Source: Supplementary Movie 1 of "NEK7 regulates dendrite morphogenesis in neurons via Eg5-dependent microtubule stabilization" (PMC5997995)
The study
The authors ask whether NEK7, a kinase known from dividing cells, has a role in neurons that no longer divide. They deplete it in cultured mouse hippocampal neurons and examine cell shape and microtubules.

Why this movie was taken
It compares microtubule growth in two conditions, side by side. Left, control shRNA; right, shNek7, which depletes NEK7. Neurons were infected with shRNA lentivirus at 3 days in vitro, transfected with EB3-Tomato at 8 days and imaged 24 h later by spinning-disc microscopy (100x objective). EB3-Tomato (white) labels growing microtubule plus ends, which appear as moving spots called comets. Each panel shows the distal part of a dendrite, with the soma towards the left: comets moving left to right, towards the tip, are anterograde; those moving back towards the soma are retrograde. The printed clock runs from 00:00 to 02:58, apparently min:s, over 150 frames (about 1.2 s apart; the methods give 1 s intervals for 2.5 min). There is no scale bar.

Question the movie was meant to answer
Does depleting NEK7 affect the number or direction of growing microtubule ends in distal dendrites?

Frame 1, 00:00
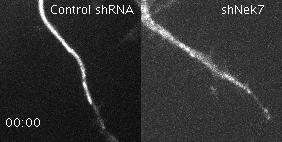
Each panel holds the distal stretch of one dendrite, where parallel microtubules serve as tracks for transport and as support for the shaft. Microtubules lengthen mainly at their plus ends, and EB3 binds the stabilising, GTP-rich cap there for only seconds, so EB3-Tomato reports ends that are growing, not stable or shrinking polymer. From other work, axonal microtubules point plus-end-out almost uniformly, whereas mammalian dendrites mix orientations: about half are minus-end-out even distally, but these are mostly stable, while the dynamic ones are mostly plus-end-out (PMC5746200). A comet moving back toward the soma therefore reveals a growing microtubule of the opposite polarity. NEK7 is known to help build spindles in dividing cells, partly by phosphorylating the kinesin Eg5 (PMC11061729); the experiment asks whether it also shapes microtubule growth in these postmitotic neurons.

At the start, both dendrites are intact and express the reporter. The control shaft is filled with EB3-Tomato, bright enough to saturate parts of the display and hide comets there, and the signal drops abruptly toward its thin distal end. The NEK7-depleted shaft looks grainier and tapers to a faint process with a small bright spot near its tip, possibly a growing end. One frame cannot reveal comet direction or how many ends are growing.

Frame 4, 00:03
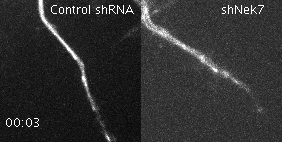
Growing microtubule ends advance toward the tip in both dendrites, so each contains plus-end-out microtubules that are actively adding tubulin. In the control, an EB3 comet near the start of the thin distal process moves farther out over these three seconds. EB3 signal also extends past the point where it had dropped off, probably because further ends grew into the narrow segment. The denser patches noted at the start therefore included real comets.

NEK7-depleted neurons have not lost this outward growth: several separate spots in the distal shaft appear to shift tipward, and the leading one fades at the latest time. That fading could mean its GTP cap was lost, or simply that it left focus. The weak spot near the tip, which I suggested might be a growing end, dims and then reappears nearer the soma. It could be a retrograde comet, but the faint process itself also shifts, so this is unresolved. The interval is too short to compare comet numbers or polarity.

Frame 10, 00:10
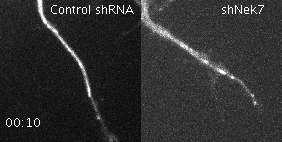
Microtubules keep growing outward in both dendrites, and new plus ends now enter the thinnest distal segments. In the NEK7-depleted neuron, one EB3 comet travels out along the narrow process until it lies close to its visible end. Behind it, EB3 gathers into an intense patch in the shaft, from which a smaller spot separates tipward. This is probably several plus ends growing along a shared bundle at slightly different speeds, rather than one end branching. A further comet runs along the fine neurite beside the soma-side bend, away from the dendrite; whether that neurite is a branch or merely crosses is unclear.

In the control, comets follow one another into the thin segment, so its tip is repeatedly supplied with growing ends. Its bend also smooths, showing that the dendrite flexes as its microtubules grow. I see no sustained retrograde track in either dendrite. The weak NEK7-depleted tip spot vanished without continuing somaward, which weakens my retrograde reading. Comet frequency remains uncertain after ten seconds.

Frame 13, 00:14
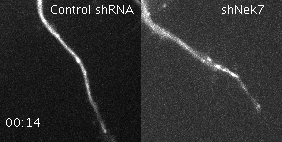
In the NEK7-depleted dendrite, several plus ends grow tipward in convoy, which supports the earlier reading of separate microtubules sharing one bundle. Three EB3 comets advance together along the distal shaft; as they near the kink where it narrows, they close up into an almost continuous bright streak, and the leading one dims as it enters the thin process. The ends ahead of them make little further progress. EB3 lingers there as a loose cluster, probably because growth slows or stops near the membrane at the tip, although replacement by later ends would look similar. A spot on the shaft's edge hardly moves, so I would not call it a comet with a direction.

In the control, a plus end continues outward through the thin distal segment, and by 00:14 EB3 signal behind it is more continuous, probably from following ends, though a focus change could contribute. Neither dendrite shows a convincing retrograde track. Four seconds show that outward growth persists without NEK7, but cannot establish its frequency or polarity balance.

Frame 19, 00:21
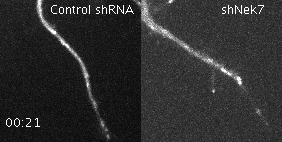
In the NEK7-depleted dendrite, a plus end has left the shaft bundle and is growing into a thin lateral protrusion. An EB3 comet appears near its base and advances steadily outward to the visible end by 00:21. In other work, dynamic microtubules transiently enter dendritic spines and interact with actin there (PMC3214068); this is probably a similar entry, though a short side branch is possible. The convoy in the shaft meanwhile rounds the kink: its leading end runs down the thin process, while the rest bunch into a bright cluster at the corner, perhaps because the path is narrow or sharply bent. EB3 at the tip now reaches beyond its previous limit, so I was probably wrong to suggest that growth was stalling at the membrane there.

The control now shows a microtubule of opposite polarity. From about 00:16 an EB3 comet leaves the bend and runs steadily back toward the soma, at about the speed of the outgoing comets, while successive plus ends still grow out through the thin segment. Its dendrite therefore holds growing minus-end-out as well as plus-end-out microtubules, as expected of a mammalian dendrite. A spot in the depleted shaft also steps somaward from 00:19 to 00:21, but it needs more time.

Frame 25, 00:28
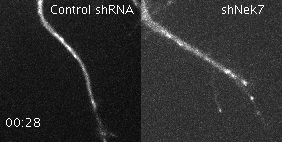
In the NEK7-depleted dendrite, the queue of growing plus ends at the kink clears. The bright EB3 cluster resolves into separate comets that follow one another down the thin process, so the narrowing bunched these ends without stopping them. By 00:28 newer ends from the shaft reach the corner, and the bend itself shifts, showing that this region is flexible.

The plus end in the lateral protrusion also keeps growing, well past what I took to be the visible end, then slows after about 00:25. Either the protrusion lengthened or its outer part was previously too faint to see. EB3 alone cannot tell whether the microtubule pushed it out.

The spot that had begun stepping somaward in the depleted shaft continues along its edge until about 00:24, then fades. Six consecutive steps in one direction make it a probable retrograde comet, and so a minus-end-out microtubule, though it is faint.

In the control, the retrograde comet keeps running toward the soma and passes comets growing the other way, so oppositely oriented microtubules lie side by side in one shaft. Other comets still advance tipward, while the distal end shifts and a fine side process becomes visible, probably a filopodium or small fork.

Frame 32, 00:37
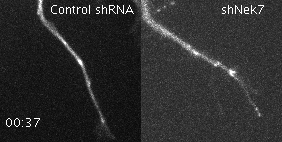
Growing plus ends take divergent paths at the kink in the NEK7-depleted dendrite. One end from the corner cluster does not turn into the thin process but grows straight ahead, so that by 00:31 EB3 forms a fork whose upper arm fades by about 00:36. This corrects my impression that the cluster simply filed down one path. That end probably entered a short side protrusion or broader distal cytoplasm and lost its GTP cap, although it could have left focus. Meanwhile the distal dendrite bends into a smoother curve, and fresh comets keep advancing tipward along the shaft.

In the lateral protrusion, EB3 makes no further headway and fades, consistent with growth ending after its earlier slowing, although focus loss is possible.

In the control, the retrograde comet nears the soma-side end of the shaft by about 00:33 and is then lost; its microtubule had grown somaward for about 17 s. An outgoing comet advances until about 00:34, then holds and dims where the tip spreads into a faint fan, perhaps a small growth-cone-like ending. More EB3 patches follow behind. I see no new retrograde track in the depleted dendrite.

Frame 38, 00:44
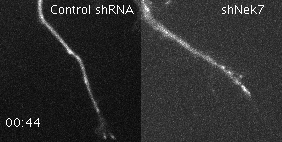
Growing plus ends now explore separate branches of the control tip. EB3 comets pass the place where an earlier one held and dimmed, and by 00:44 two spots sit at the ends of two diverging prongs. This supports the earlier idea of a small fork or growth-cone-like ending, and shows that growth does not have to stop at its base. Near the bend of the same dendrite, a spot steps somaward from 00:40 to 00:44, probably a second, shorter retrograde comet.

In the NEK7-depleted dendrite, the end at the tip of the thin process brightens at 00:38, then is lost within a second or two, probably because its GTP cap disappeared at the membrane, though it may have left focus. The corner cluster meanwhile spreads into a train of comets that advances steadily until about 00:42. Its leading end then barely moves, while the process beyond becomes almost empty of EB3, perhaps partly through defocus. One spot diverges to the side at 00:40 and fades, with signal returning there by 00:44, so ends probably probe this small protrusion repeatedly.

I see no retrograde track in the depleted dendrite during these seconds.

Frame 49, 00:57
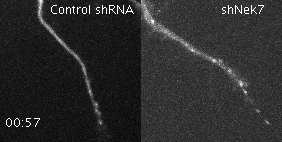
In the NEK7-depleted dendrite, the leading plus end, which had barely moved, resumes growth and runs out along the emptied thin process from 00:46, slowing once more at about 00:49-00:51 before reaching far out by 00:57. Its stalls were therefore pauses, not the end of growth, and the process remained a usable path. Two comets trail it at 00:46. Behind them, another bright EB3 patch travels down the shaft, reaches the kink at about 00:50, and by 00:52 breaks up, with a short arm pointing into the side protrusion. That repeated entry supports the idea that ends probe this protrusion. Other ends turn into the thin process and follow the leader by 00:57, while a fresh pair advances along the mid-shaft.

In the control, the two spots in the prongs vanish by 00:46, probably as growth ended, or because they left focus or the field, whose edge lies just beyond. A following comet reaches the splayed tip by about 00:50, and by 00:54 EB3 lies beyond it and in a short side protrusion. From 00:55 a spot in the distal shaft steps somaward, perhaps the start of another retrograde track. I see none in the depleted dendrite.

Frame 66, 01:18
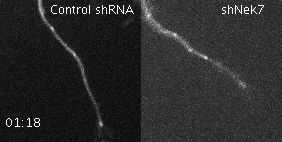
Microtubules of both polarities are now growing in both dendrites. In the NEK7-depleted one, an EB3 comet leaves the region of the kink at about 00:58 and runs back along nearly a third of the visible dendrite, step by step, until about 01:10, passing outgoing comets on the way. In the control, one or two comets run somaward from the distal shaft until about 01:10, and a clearer one sets out at about 01:09 and is still moving toward the soma at 01:18. These tracks are sustained and about as fast as anterograde ones, so they report growth of minus-end-out microtubules rather than drift.

Most growth in the depleted dendrite is still outward and reaches the thin process in bursts. The two leading comets are gone from it by 01:01, lost to catastrophe or out of focus. A new convoy bunches at the kink by 01:04 and sends ends into the process until about 01:10. By 01:18 only diffuse EB3 remains there, while another plus end advances along the mid-shaft. The shaft has become wavier, so the distal process may have slackened or pulled back; defocus could also hide it.

In the control, a plus end grows past the splayed tip to the edge of the field by 01:04, and a later one lies at the splay at 01:18.

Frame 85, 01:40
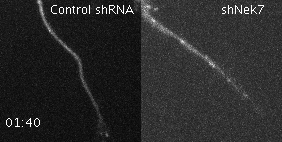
In the NEK7-depleted dendrite, another microtubule of opposite polarity grows toward the soma while most plus ends still grow outward. An EB3 comet sets out from the mid-shaft at about 01:28, crosses an outgoing comet at about 01:33, and is still moving steadily somaward at 01:40. It is the clearest retrograde track so far, because each step follows the last.

The dendrite also straightens, and its distal process becomes a microtubule path again. The waves and kink are gone by about 01:28, and comets now pass the former corner without bunching, which supports the idea that the bend had caused the crowding. By 01:32 a spot already lies far out, beyond where signal had ended at 01:18, so the earlier emptiness was reversible. The straightening probably reflects restored tension, from tip adhesion, actin or motors; EB3 cannot show which, and drift could contribute.

In the control, the retrograde comet that set out at 01:09 is followed until about 01:22, and no clear new one replaces it. The plus end at the splay grows on to its far edge by 01:25, a second follows by 01:28, and at 01:40 spots occupy two neighbouring prongs, so repeated probing continues.

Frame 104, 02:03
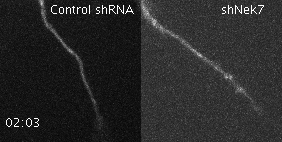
The retrograde comet in the NEK7-depleted dendrite runs on until about 01:50, close to the soma-side end of the shaft, so its microtubule grew somaward for some 20 s and over more than a third of the visible length. That is sustained growth of a minus-end-out microtubule. A further comet begins to move somaward in mid-shaft at about 01:58 and continues through 02:03.

Plus ends also keep growing tipward at short intervals along the straightened shaft. An EB3 comet that lies beyond mid-shaft at 01:40 reaches the thin distal process by about 01:53, and another follows it there by about 01:58. Growth also reaches far along the process at 02:00. By 02:03, EB3 sits in two broader, slightly offset patches in the distal dendrite, one bulging to the side. Several ends may be spreading across a wider stretch or entering a protrusion; a returning bend or focus change could look similar.

In the control, ends re-enter both prongs by 01:52, after those seen at 01:40 have gone. EB3 concentrates at the splay at 01:56 as another comet approaches, but only diffuse signal remains there by 02:03, consistent with brief, repeated probing. I see no clear retrograde track there now.

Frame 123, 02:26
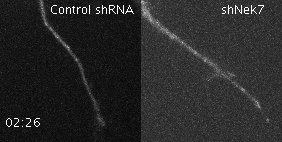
In the NEK7-depleted dendrite, growth toward the soma becomes frequent. The comet that began at 01:58 continues to about 02:08, and a second leaves the distal shaft at about 02:04 and runs somaward to about 02:15, probably to 02:21. Two minus-end-out microtubules were therefore growing within one short stretch almost together.

Other plus ends fan out from the distal shaft into side protrusions or continue to the tip. The offset EB3 patches of 02:03 resolve by 02:07 into a short lateral arm and signal continuing along the main process, supporting the protrusion reading. By 02:26, faint EB3 arms project from both sides of this region, one angled back toward the soma. Plus ends probably enter filopodia there; a backward-angled branch does not by itself imply a retrograde microtubule in the shaft. A bright comet advances down the thin process from 02:19, nearing its end by 02:26. Beyond it, a faint spot lies slightly more somaward at 02:22 and 02:26 than at 02:19, but a moving tip would look the same.

In the control, an EB3 comet advances into the splayed tip between 02:19 and 02:26, continuing the repeated probing.

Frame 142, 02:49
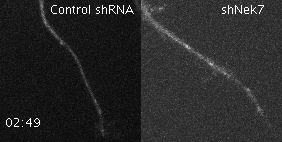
The NEK7-depleted dendrite keeps growing microtubules in both directions as its distal process bends again. From about 02:27 a comet in the thin process moves back toward the shaft until about 02:42, probably retrograde, although outgoing comets cross it. A clearer one runs quickly somaward through the mid-shaft from 02:37 to 02:42, and another is setting out there at 02:49. Plus ends also stream to the tip: three EB3 spots are strung along the process at 02:30, and one near the far end lies farther out at 02:45 than at 02:42. By 02:49 a bend has returned near the former corner without the dense crowding seen earlier, so a bend alone does not force ends to bunch.

The distal side arm fades after about 02:33, but the arm angled toward the soma stays faintly visible, so this protrusion outlasts the EB3 burst within it. Bright patches along the fine neurite near the soma-side end shift both ways, too erratically to give a direction.

In the control, two short somaward runs occur between about 02:28 and 02:33, in the distal shaft and near its soma-side end; both are too brief to be sure of. A spot lies far beyond the splay at 02:33, and by 02:49 EB3 again extends along a prong.

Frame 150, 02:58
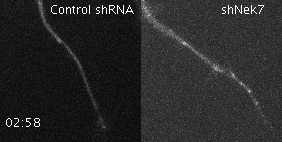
In the NEK7-depleted dendrite, plus ends grow in both directions to the end. The comet that set out somaward at 02:49 continues through the mid-shaft until about 02:54. A bright EB3 comet just before the bend advances tipward from 02:52 to 02:58, and by then is one of a string of spaced comets around the bend and into the thin process. The dendrite also kinks slightly just before the bend at 02:58, and ends still pass without piling up.

In the control, the prong signal seen at 02:50 is gone by 02:54, probably as growth ended, and EB3 gathers at the splay again by 02:58.

Over the whole movie, growth in both dendrites is mostly anterograde, and outgoing comets are about equally dense along the two. Retrograde comets occur in both: three firm tracks and a few shorter ones in the control, the firm ones all before 01:23, against seven or eight in the depleted dendrite, most of them after 01:28. That tilt suggests that NEK7 loss favours growing minus-end-out microtubules distally, perhaps through Eg5, which crosslinks and slides antiparallel microtubules (PMC11061729). Control signal saturates early and is dim later, however, and a real difference needs counts from many dendrites.

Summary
Dendritic microtubules lengthen at plus ends carrying a GTP-rich cap. EB3 binds there briefly, so each comet marks one growing end, and its direction reports that microtubule's orientation. In both dendrites most ends grew outward, from the first seconds (00:00-00:03) until the movie stopped (02:58), while a minority grew back toward the soma.

In the control, successive ends entered the thin distal segment and repeatedly explored a splayed tip, occupying two prongs at 00:44, and again at 01:40. Retrograde comets ran through its shaft at about 00:16-00:33, 00:55-01:10 and 01:09-01:22.

In the NEK7-depleted dendrite, outgoing ends travelled in convoys. They bunched where the shaft bent and narrowed (00:21), then filed onward by 00:28. Others entered side protrusions (about 00:14-00:25, and by 02:07-02:26). The thin process emptied of comets by 01:18, the dendrite straightened by 01:28, growth again reached far out, and the dendrite later bent again. Retrograde comets ran at about 00:58-01:10 and 01:28-01:50, then more often: 01:58-02:08, 02:04-02:15, 02:27-02:42, 02:37-02:42 and 02:49-02:54. Catastrophe probably ended many tracks, though defocus would look the same.

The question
The movie answers the question partly. For number, outgoing comets are about equally dense along the two dendrites, so I see no clear effect. For direction, growth stays mostly anterograde in both, and both contain retrograde comets, as expected of mixed-polarity dendrites. The depleted dendrite shows more of them: seven firm or probable tracks and one faint one (00:18-00:24), against three firm and a few brief ones in the control. Most of the depleted ones come after 01:28, when the control shows only brief, doubtful runs (02:28-02:33). This fits NEK7 normally limiting growth of minus-end-out microtubules in distal dendrites, without a wholesale reversal of polarity. The caution is real: the control saturates the display early and fades most, which could hide comets, and one dendrite per condition cannot establish a difference. Kymographs from many neurons are needed.

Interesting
First, retrograde growth in the depleted dendrite is uneven in time, with five of its tracks after 01:58. One minus-end-out bundle may be regrowing repeatedly, or new microtubules may be nucleating near the tip. I am fairly sure of the tracks, unsure of the cause. Imaging EB3 with a minus-end marker, with NEK7 rescue and Eg5 inhibition, would test this.

Second, a plus end grew into a thin lateral protrusion (00:21), and later arms appeared on both sides of the distal shaft (02:26), one of which stayed faintly visible to the end. Microtubules may be delivering cargo to filopodia or helping start branches. I am fairly sure of the first entry, but less sure of the later ones or of any link to NEK7. Imaging EB3 with actin and a membrane marker would help.

Third, control ends returned to the same prongs after earlier ones vanished (00:44, 01:40). Surviving microtubules may rescue and regrow along established paths, or new ones may follow them. The repeated entry is fairly secure; the mechanism is not. Imaging tubulin together with EB3 would distinguish these.

